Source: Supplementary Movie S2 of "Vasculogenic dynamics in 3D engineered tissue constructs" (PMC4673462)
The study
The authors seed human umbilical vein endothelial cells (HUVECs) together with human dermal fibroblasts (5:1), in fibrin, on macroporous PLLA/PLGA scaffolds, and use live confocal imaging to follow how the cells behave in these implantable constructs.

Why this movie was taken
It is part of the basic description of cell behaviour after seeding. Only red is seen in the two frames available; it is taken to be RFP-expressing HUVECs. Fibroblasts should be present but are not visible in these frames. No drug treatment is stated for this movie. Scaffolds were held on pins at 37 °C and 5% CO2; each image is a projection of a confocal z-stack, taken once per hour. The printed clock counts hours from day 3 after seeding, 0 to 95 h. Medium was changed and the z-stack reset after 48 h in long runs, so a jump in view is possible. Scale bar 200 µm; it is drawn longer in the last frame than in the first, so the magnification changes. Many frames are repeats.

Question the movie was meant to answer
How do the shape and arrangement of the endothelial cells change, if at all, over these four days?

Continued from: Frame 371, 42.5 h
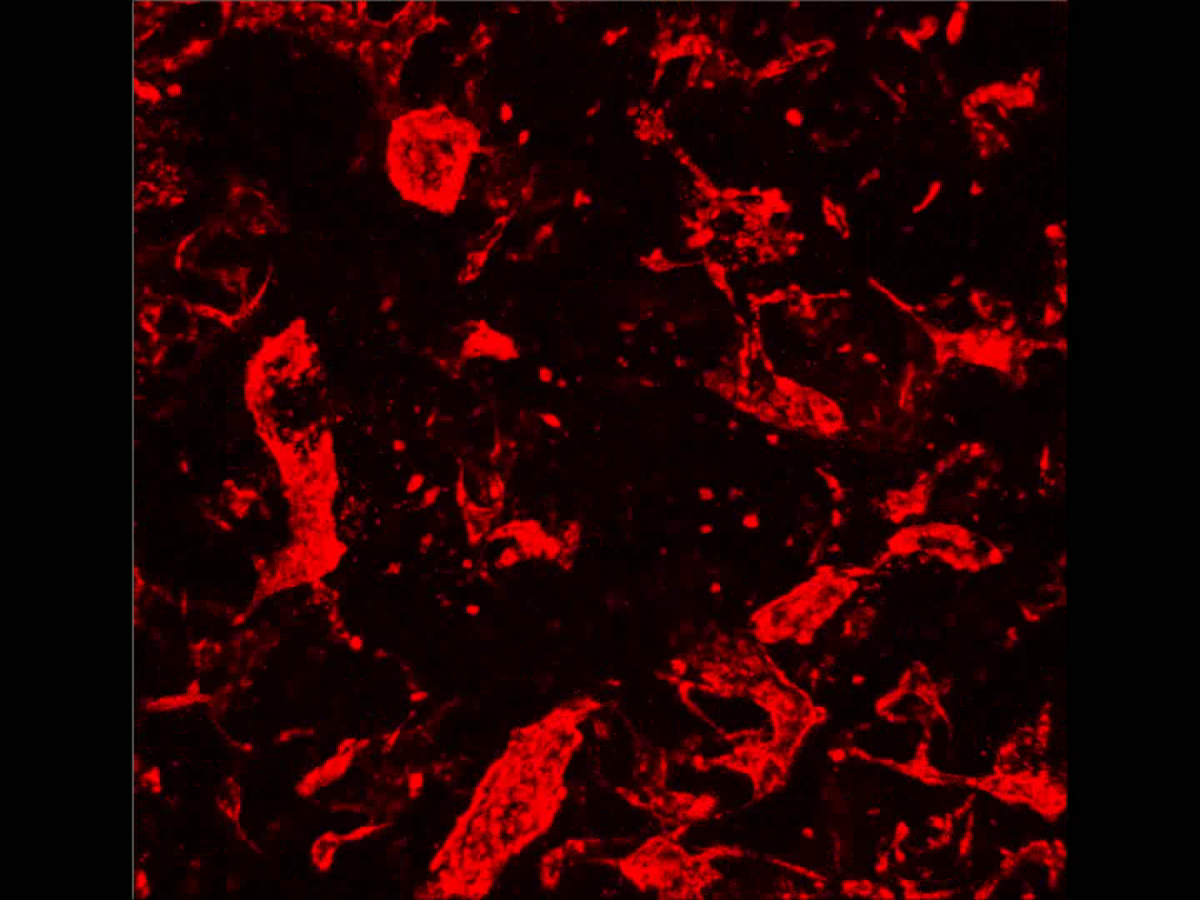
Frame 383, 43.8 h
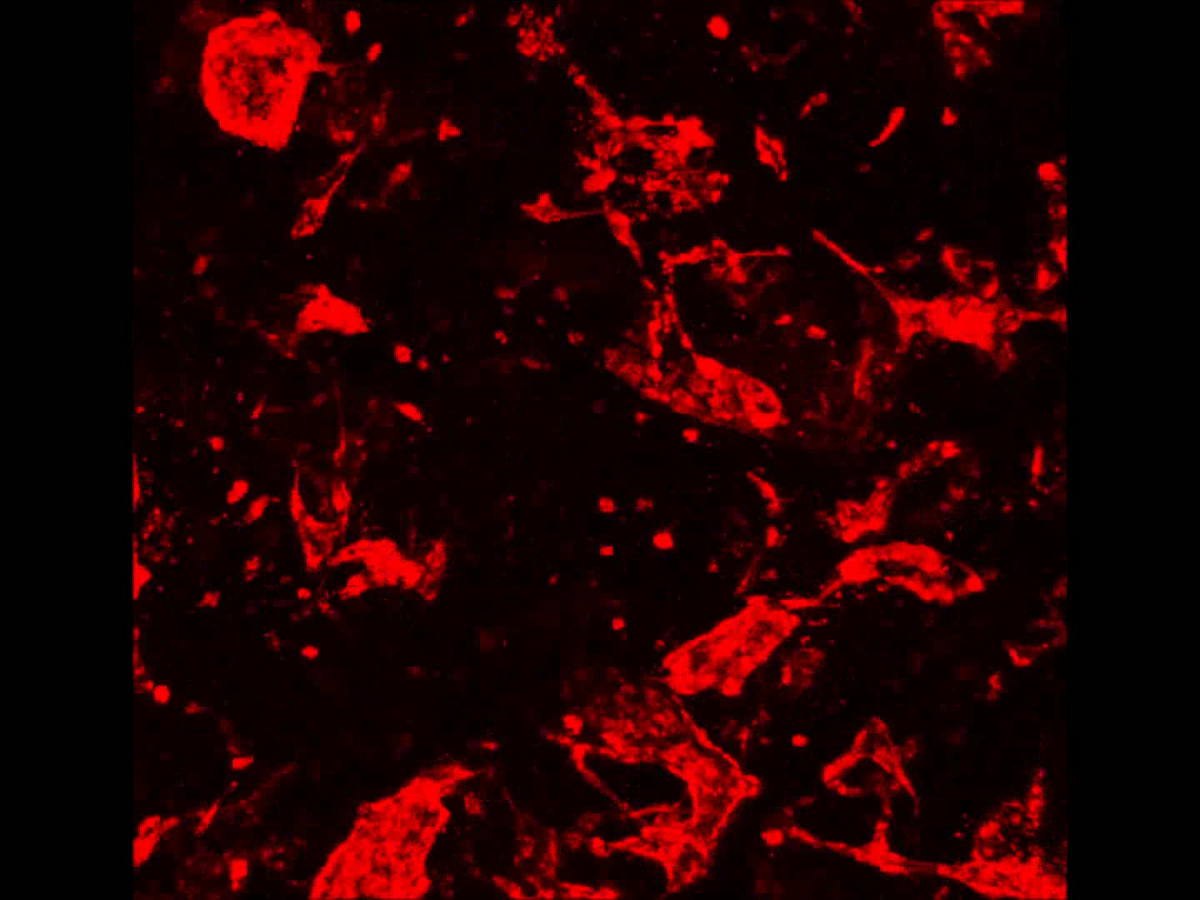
The HUVECs again do not change: this is still the day 3 starting state, enlarged by a further factor of about 1.3. Clusters, strands and single cells keep their shapes and neighbours, and the central body disappears only because it leaves the view, so this is neither regression nor migration.

The larger view refines what the HUVECs had built by day 3. The two thick bodies described as nearly meeting appear already linked by a thin process, although overlap in projection could mimic contact. A small cluster beyond the elongated body sends a long, straight process into cell-poor matrix, as an invading tip cell would, probably while pulling on fibrin. In the arch-shaped sheet, labelled cells border an open gap with smooth, inward-curving edges, a shape that tension between anchored cells could produce. Thus probing, bridging and sheet formation coexist before the later remodelling, but none of these gaps demonstrates a lumen.

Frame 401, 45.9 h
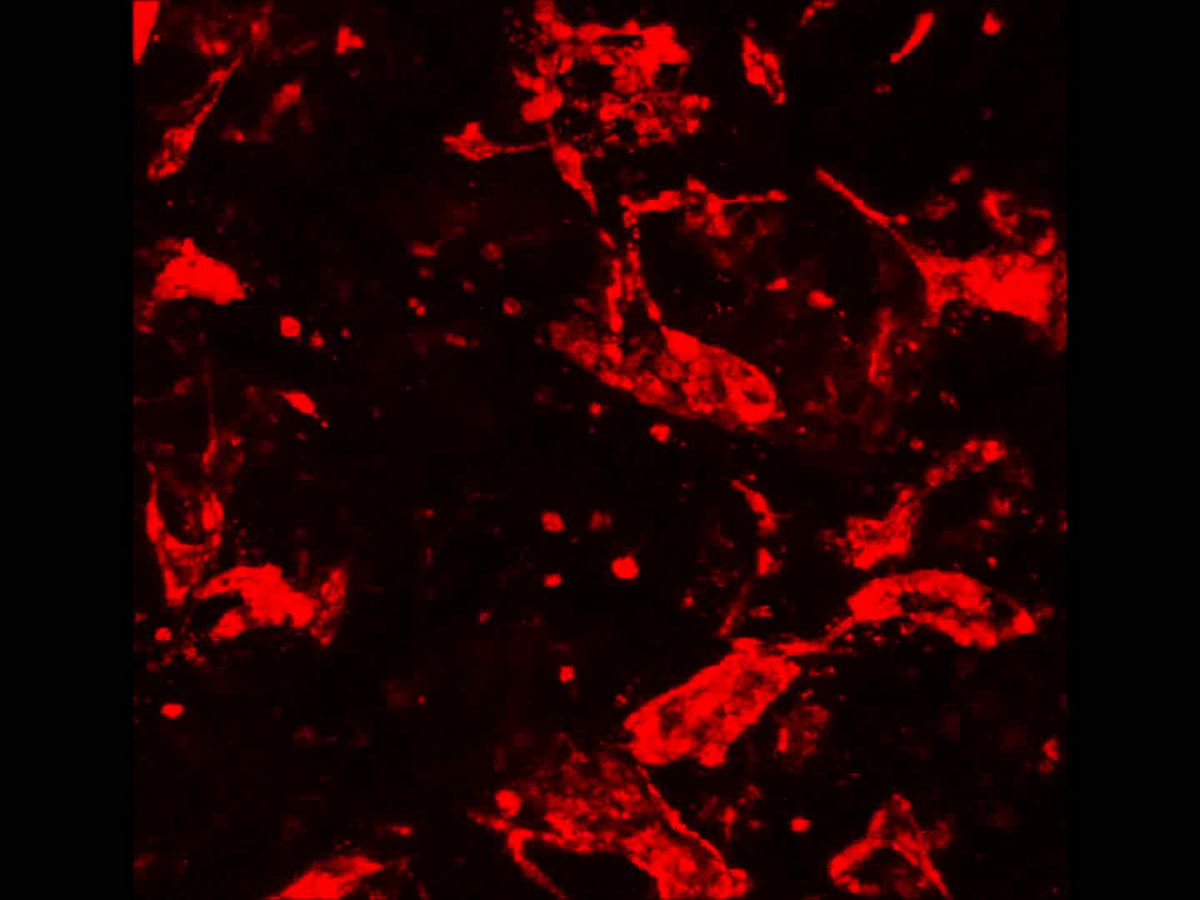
The HUVECs do not change here either: this is the same day 3 starting state, magnified by a further factor of about 1.25. Clusters, cords and single cells keep their shapes and neighbours, and those that disappear have only left the view.

The closer view shows how the early cords are put together. The link between the speckled cluster and the elongated body below it is a chain of narrow cells or cell segments, partly in two rows, rather than one smooth tube. Such chains fit cells following one another along shared fibrin tracks, with VE-cadherin contacts probably still maturing. The thin connection between the two thick bodies still looks like tapered processes meeting, which supports early bridging, although enlargement cannot rule out overlap in depth.

At one end of the elongated body, cells ring a small dim centre. This could be an early lumen or vacuole, but a gap between cells would look the same.

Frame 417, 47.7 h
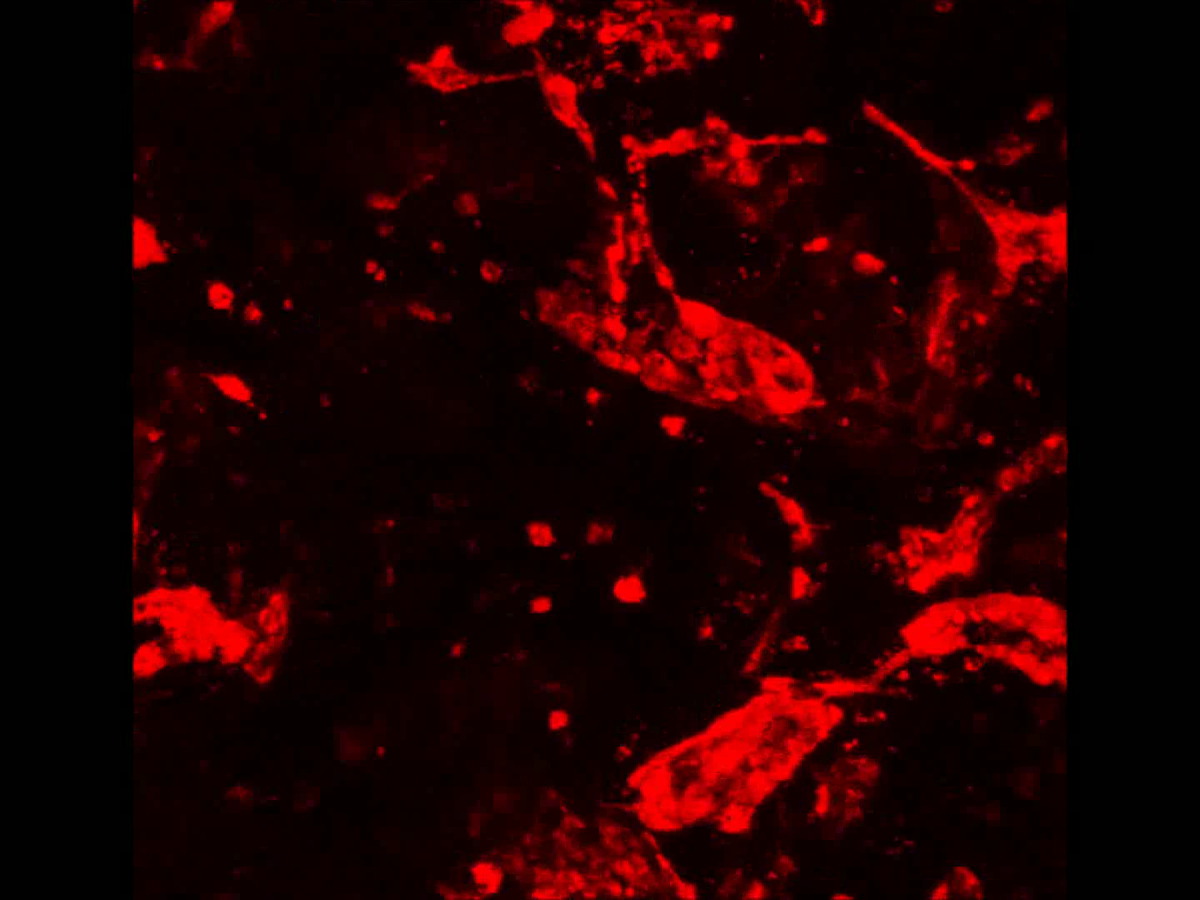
The HUVECs do not change over this interval: this is still the day 3 starting state, enlarged by a further factor of about 1.2. Clusters, chains and single cells keep their relative positions, so nothing here is spreading, migration or loss.

The closer view shows cords at different stages of assembly. In the link between the two thick bodies, a tapered process from each side meets the other along one line, as expected if cells pull on shared fibrin and align it between them. Nearby, a curved cell, a small compact cell and a faint spindle-shaped one form a broken row pointing at the same body, probably an incomplete cord, although a regressing one would look similar in a still view.

The dim centre in the elongated body now has a clearer oval rim of cells, with packed rounded cells beside it. That remains compatible with an early lumen, but a gap in a sheet would also fit.

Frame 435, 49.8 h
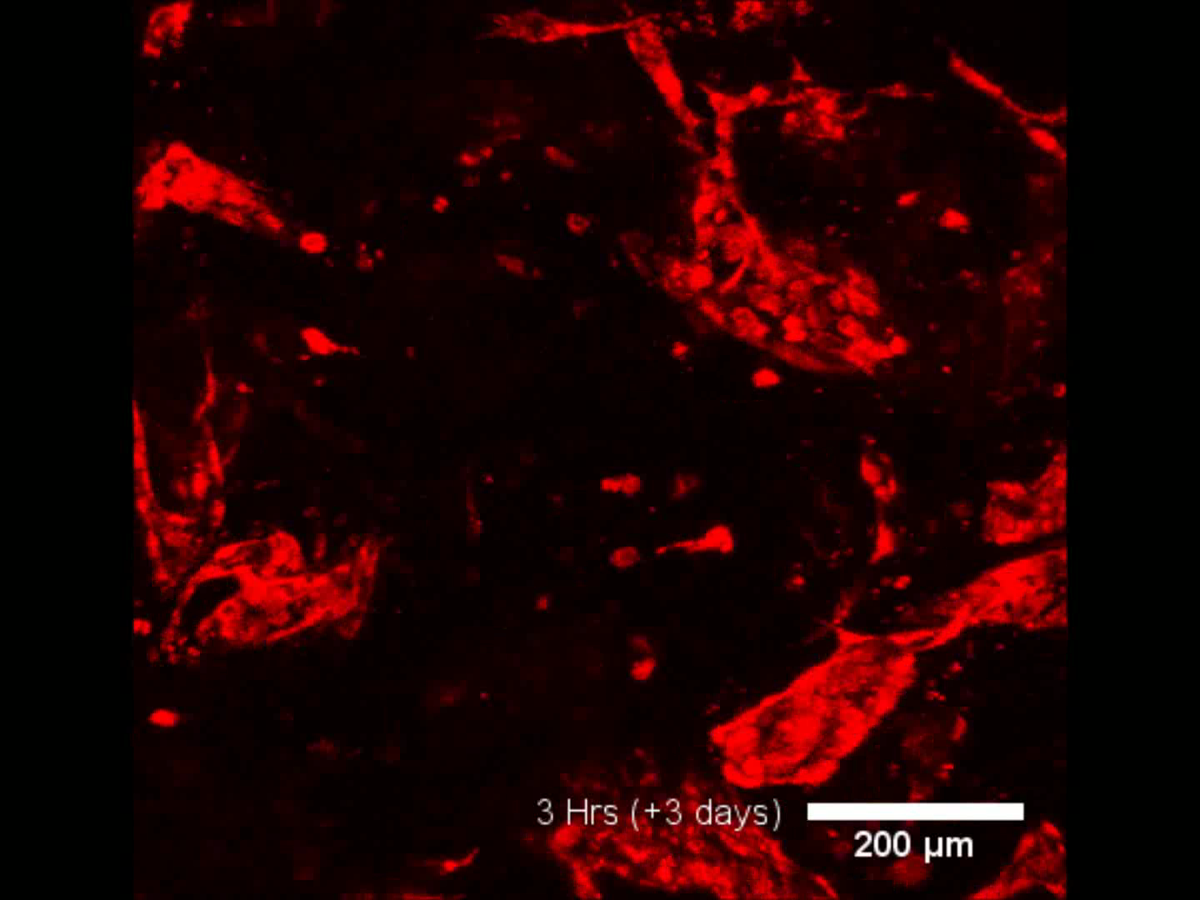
The HUVECs are remodelling again: the clock now runs from 0 to 3 h after day 3, replaying the first hours close up. An isolated rounded cell becomes triangular by 2 h, then by 3 h sends out a tapered process roughly 50 µm long toward a small neighbour. This shows it is viable, probably pulling on fibrin as it probes for a partner.

Cells in the two-row chain draw together into a thicker cord that fans into the elongated body. The curved and compact cells in the broken row also become linked, which could be a cord being assembled, though so brief a contact does not settle the matter. The thin bridge between the thick bodies persists.

The dim centre at the elongated body's end narrows, becomes triangular and is gone by 3 h, so it was more likely a transient gap or vacuole than a stable lumen, although a focal shift could hide it. Rounded cells within that body become individually distinct. The shared shift of about 100 µm is construct drift.

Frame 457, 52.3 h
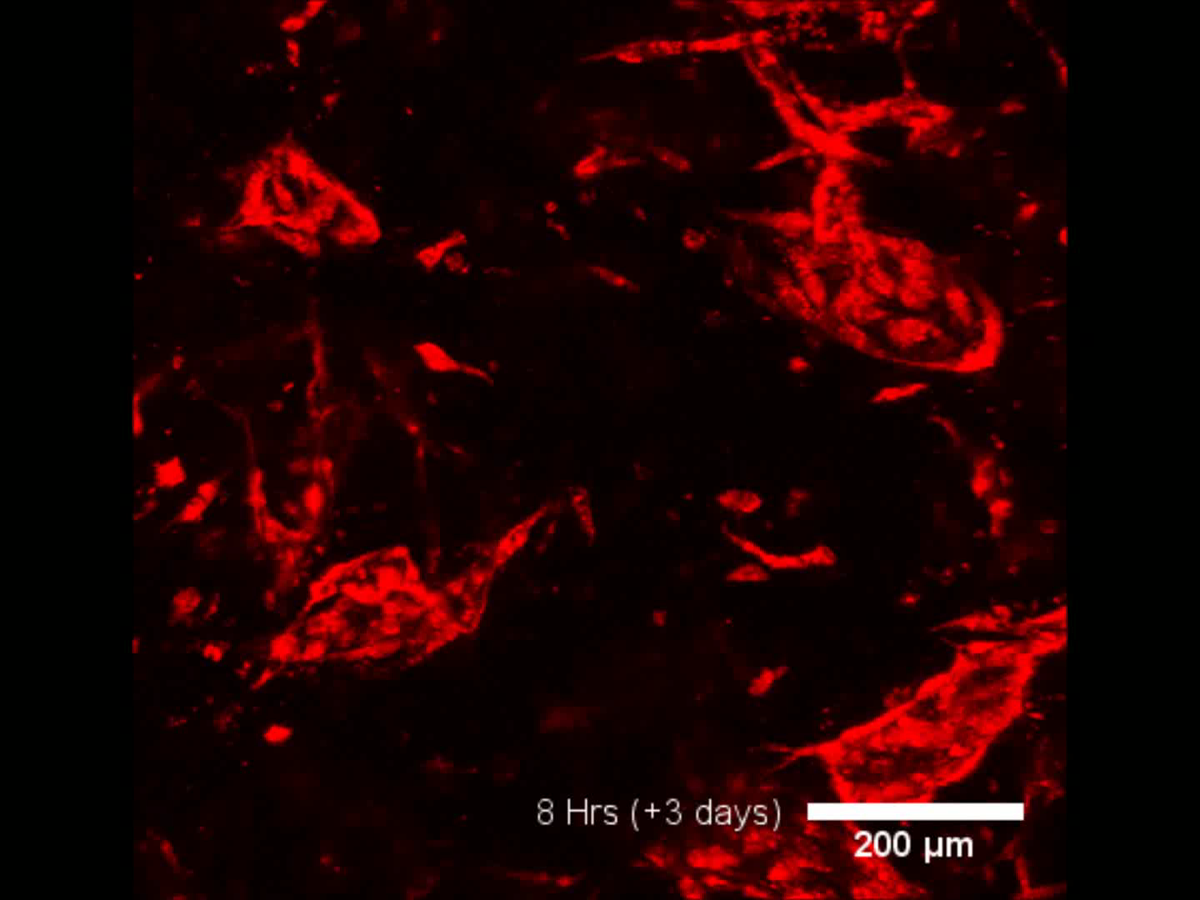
The HUVECs switch from packing into bodies to sending invasive processes out of them, between 3 and 8 h after day 3. The thick body's blunt free end shows only a nub at 7 h but pointed processes roughly 50 µm long by 8 h, resembling tip cells. The folded sheet across the sparse region, which is the small cluster beside the central body seen close up, extends an arm about 100 µm long from 5 h, nearly reaching a small spindle-shaped cell, while its open gap fills in. Rounded cells nearby also become spindle-shaped or branched, probably as they adhere to and pull on fibrin.

Contacts are selective: the single probing cell reaches its small neighbour around 4–5 h, then forks and bends past it. The bridge between the thick bodies persists but frays into parallel strands. The broken row loses its faint link to the body by about 6 h, so early contact does not commit cells to a cord.

Above the elongated body, two strands converge into a sharper branch point, as shared tension could produce.

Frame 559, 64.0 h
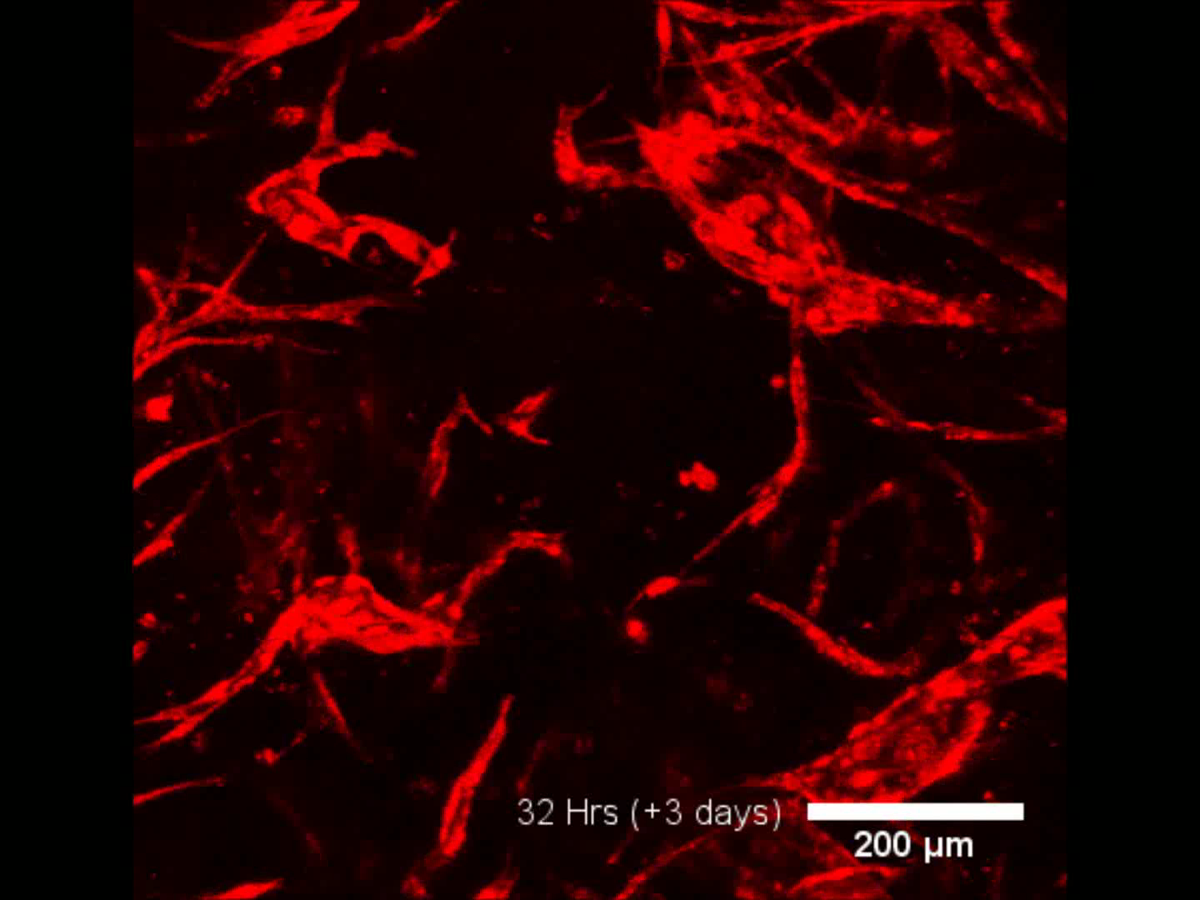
The HUVECs now convert packed bodies into sources of long cords. Between 8 and 32 h after day 3, the elongated body's neck thins into a straight strand across it. From about 20 h this strand emerges beyond the lower margin, then lengthens to roughly 110 µm by 24 h and 270 µm by 32 h, nearly reaching small cells in the sparse region. That pace fits collective migration behind a leading cell, probably along strained fibrin, although the strand may cross the body at another depth. The body's blunt end meets an approaching strand around 22–24 h and becomes a tapering cord by 32 h, as cells elongate and possibly leave the mass.

The folded sheet similarly slims as its tail lengthens. Between it and the rounded mass of the wide view, a small compact cluster opens into two arms, one of which reaches a lone rounded cell by 32 h. Weak links are lost or thinned: a chain spanning the sparse region at 20 h is broken by 24 h, with rounded cells nearby, and the compact cluster's link to neighbouring strands, thick at 24–28 h, narrows to a thread without breaking. Selective stabilisation of contacts is therefore likely.

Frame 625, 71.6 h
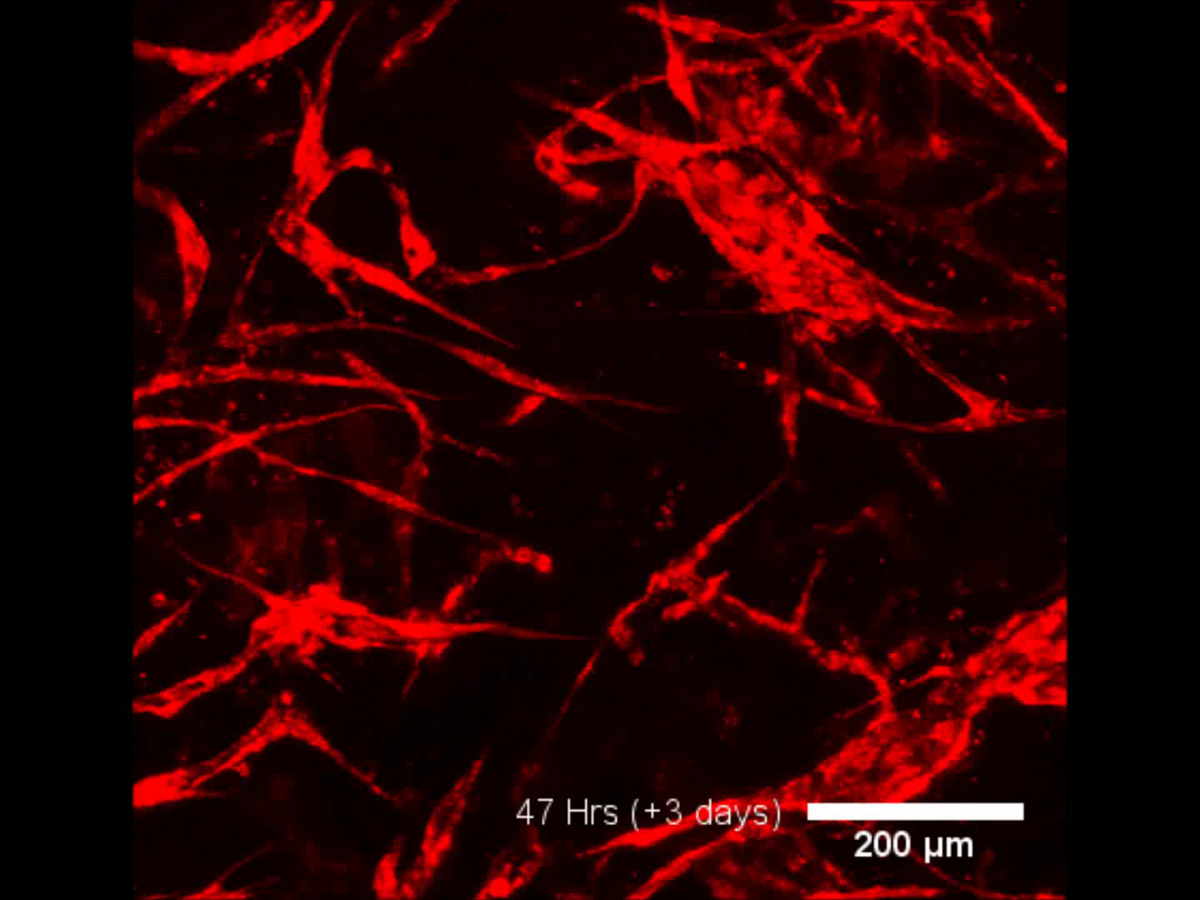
The HUVECs now join cords into longer routes across the cell-poor gap, between 32 and 47 h after day 3. The strand from the elongated body meets the neighbouring chain by about 37 h, and that chain reaches the large lower sheet, formed by the two thick bodies, by 44–47 h. Part of the strand thins to a thread, probably because its cells stretch or redistribute.

Partners also change. The small compact cluster, now an open V, had taken in a lone rounded cell at the tip of one arm; this cell separates by 37 h, and the other arm bends over and joins it by 44 h. A process visible from the elongated body by 42 h appears to reach the same cell by 47 h, spanning roughly 200 µm. The partly enclosed space is therefore a mesh opening made by encirclement, not a lumen. The folded sheet meanwhile sharpens into a star, and its leading process touches the chain's lower branch by about 45 h.

Parallel cords advance up to about 250 µm, plausibly along fibrin aligned by traction. An isolated rounded cluster elongates, then breaks into specks after 37 h, which suggests death of unincorporated cells, though no death marker confirms it.

